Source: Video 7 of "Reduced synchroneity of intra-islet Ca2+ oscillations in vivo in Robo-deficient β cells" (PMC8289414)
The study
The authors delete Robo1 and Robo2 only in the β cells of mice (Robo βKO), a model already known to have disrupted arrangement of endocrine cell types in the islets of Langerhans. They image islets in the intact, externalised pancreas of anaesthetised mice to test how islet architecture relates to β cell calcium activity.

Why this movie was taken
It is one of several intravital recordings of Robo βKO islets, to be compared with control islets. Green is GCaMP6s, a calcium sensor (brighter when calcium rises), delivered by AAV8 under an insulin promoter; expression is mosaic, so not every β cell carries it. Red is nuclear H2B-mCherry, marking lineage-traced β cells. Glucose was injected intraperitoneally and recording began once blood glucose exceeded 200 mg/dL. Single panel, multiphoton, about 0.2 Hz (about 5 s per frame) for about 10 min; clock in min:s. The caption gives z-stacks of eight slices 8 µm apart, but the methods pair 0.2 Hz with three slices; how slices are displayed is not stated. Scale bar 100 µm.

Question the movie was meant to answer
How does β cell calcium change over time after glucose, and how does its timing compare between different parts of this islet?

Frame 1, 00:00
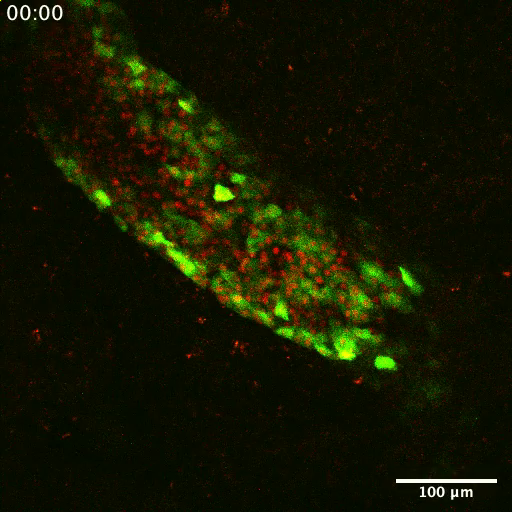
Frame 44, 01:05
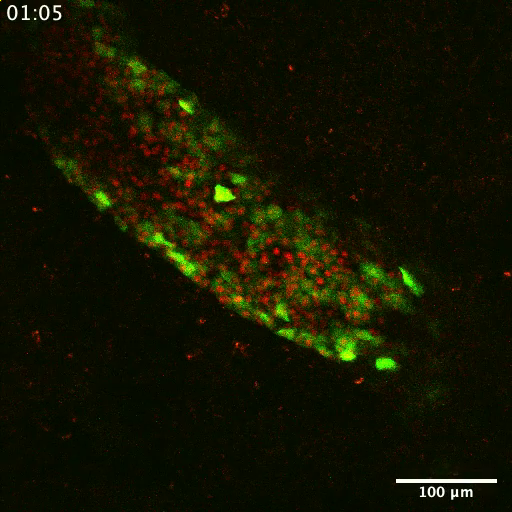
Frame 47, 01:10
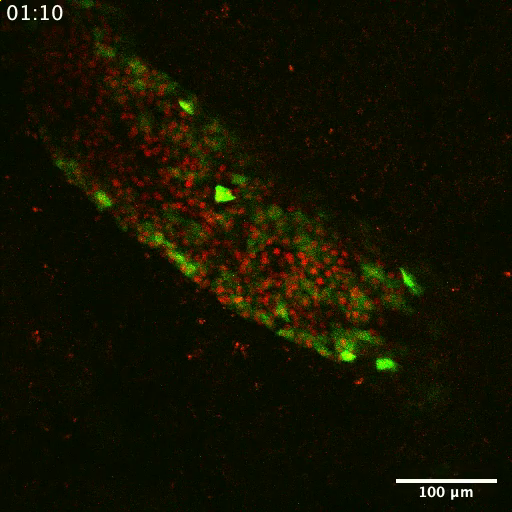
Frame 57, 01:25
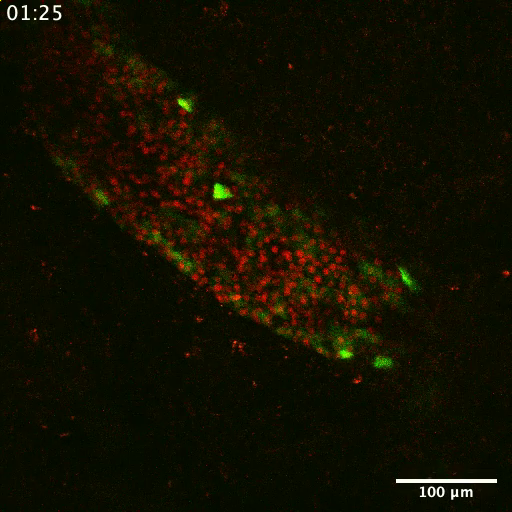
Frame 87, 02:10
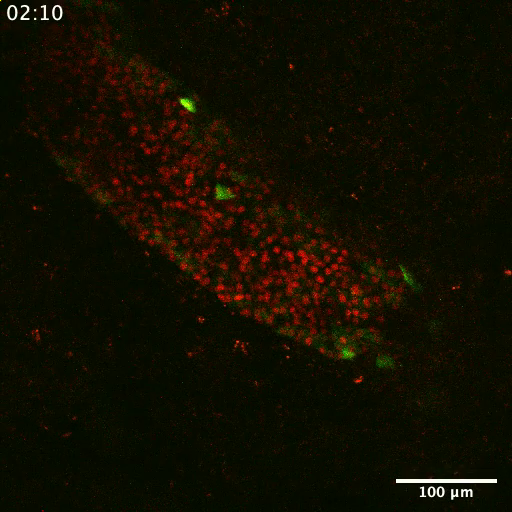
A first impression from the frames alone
A Robo βKO islet keeps one slow calcium rhythm along nearly 500 µm. Three shared upstrokes (02:15, 05:40, 09:00) and three shared falls recur about every 3.4 min, and no whole region drops out or runs its own rhythm. Robo loss is known to disturb islet arrangement, so retained synchrony suggests that disrupted architecture need not abolish coupling in every islet. Inference: enough β-β contacts with connexin 36 remain here, or a common nerve, blood-borne or metabolic input paces the cells. The movie cannot separate these.

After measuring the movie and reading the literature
Some Robo-deficient islets still pulse as one
In this mouse islet, whose insulin-producing cells lack Robo, 388 of 395 measured patches switch calcium on and off together along about 490 µm, as the authors already report for a subset of such islets; one cell at the edge does not follow.

What was not tested comes first. Nothing in this movie measures β-β contacts, connexin 36, nerve activity or Robo deletion in this islet. The synchrony is seen; its cause is inferred.

The first reader saw a Robo βKO islet whose calcium rises and falls as one along nearly 500 µm. The pixels agree. The file holds about 120 distinct images, one every 5 s. All three rises and all three falls are shared. Of 395 active regions spanning 490 µm, 388 form one correlated group; time-shifted traces give at most 21% in one group on average. With saturated regions removed, 90% of half-rise times lie within about 3.5 s of the median, less than one frame. Scattered light is not the cause across the islet: outside it, the signal change is down to 3% by about 20 µm.

Some measurements go against perfect synchrony. One bright cell on the upper margin climbs from about 03:20 and stays high through the second silent phase. It is clipped, and could be stressed or over-expressing the sensor. One of three falls runs from upper left to lower right at about 50 µm/s; the other two do not. Frame-to-frame changes correlate at only 0.575.

The measurement discriminates. It groups 470 of 471 and 680 of 700 regions in two controls and 579 of 581 in Robo βKO Video 6, but 248 of 338 and 120 of 235 in Robo βKO Videos 4 and 5.

The best explanation is that some Robo βKO islets keep enough β-β contacts for gap-junction coupling. Cx36 is present and correctly placed in this genotype, and contact frequencies, lower on average, overlap controls. A common nerve or blood-borne input fits the near-simultaneous rises and is not excluded, although nerves, vessels and perfusion are unchanged in amount and other islets of the genotype break into separately timed patches. Incomplete deletion is argued against by the lineage label, not ruled out. The authors say a same-islet comparison of contacts and synchrony remains to be done.

None of this is new. This video's caption says that a subset of Robo βKO islets retain synchronized oscillations, and the Results cite Videos 6 and 7 for it. The companion islet, the spread among islets, and the phase lag and wave speed of synchronous islets are plotted. One odd cell and one directional fall are too thin to carry a claim. The result is real and already reported.

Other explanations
(1) Shared nerve, blood-borne or whole-body input: about 15%. For: near-simultaneous rises. Against: nerve area, vessel area and glucose-analogue perfusion are unchanged in Robo βKO (Fig 6 and supplement), and other islets of the genotype desynchronise. Unchanged amount of nerve is not a test of drive; not excluded. (2) Incomplete Robo deletion: about 10%. For: this islet was not genotyped. Against: many H2B-mCherry nuclei marked by the same Cre, the authors' argument; a reporter does not prove loss of both genes. (3) Scattered light, projection or saturation as the main cause: under 5%. Against: outside signal falls to 3% by about 20 µm, unsaturated regions agree, and the same code finds disorder in Videos 4 and 5. (4) Few slow cycles inflate correlation: true of any 10-min trace (the shifted null still gives a 21% group), but three aligned rises do not depend on it.

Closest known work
Nearest: PMC8289414, opened: same movie, same claim, same proposed cause. Left over: a region-by-region timing measurement of Video 7, one marginal cell, one directional fall. PMC3554663, opened, passages: acute slices; reviews synchronous islet calcium with lags of 1-2 s and waves at 20-200 µm/s; same synchrony, normal islets, mostly fast oscillations. PMC6052079, opened but the words searched gave no match; its abstract says Robo loss disrupts architecture. Not opened, abstract openings only: PMC10803032 (coupling versus intrinsic dynamics), PMC9007585 (zebrafish islet innervation).

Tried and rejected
First masks included background and the scale bar, lowering the scores of sparse movies (Video 6 mean r 0.421); replaced by an activity threshold. Fixed pacemaker site: smoothed rise maps of events 2 and 3 agree (r 0.85), event 1 does not (0.28, 0.14), and differences are mostly within a frame. Consistent fall direction: only 1 of 3. Marginal cell as a second oscillator: one slow rise and decay, no period, clipped. Marginal cell as special to this islet: low-correlation regions also occur in Videos 1, 2 and 6 (1, 9 and 1 regions below r 0.5).

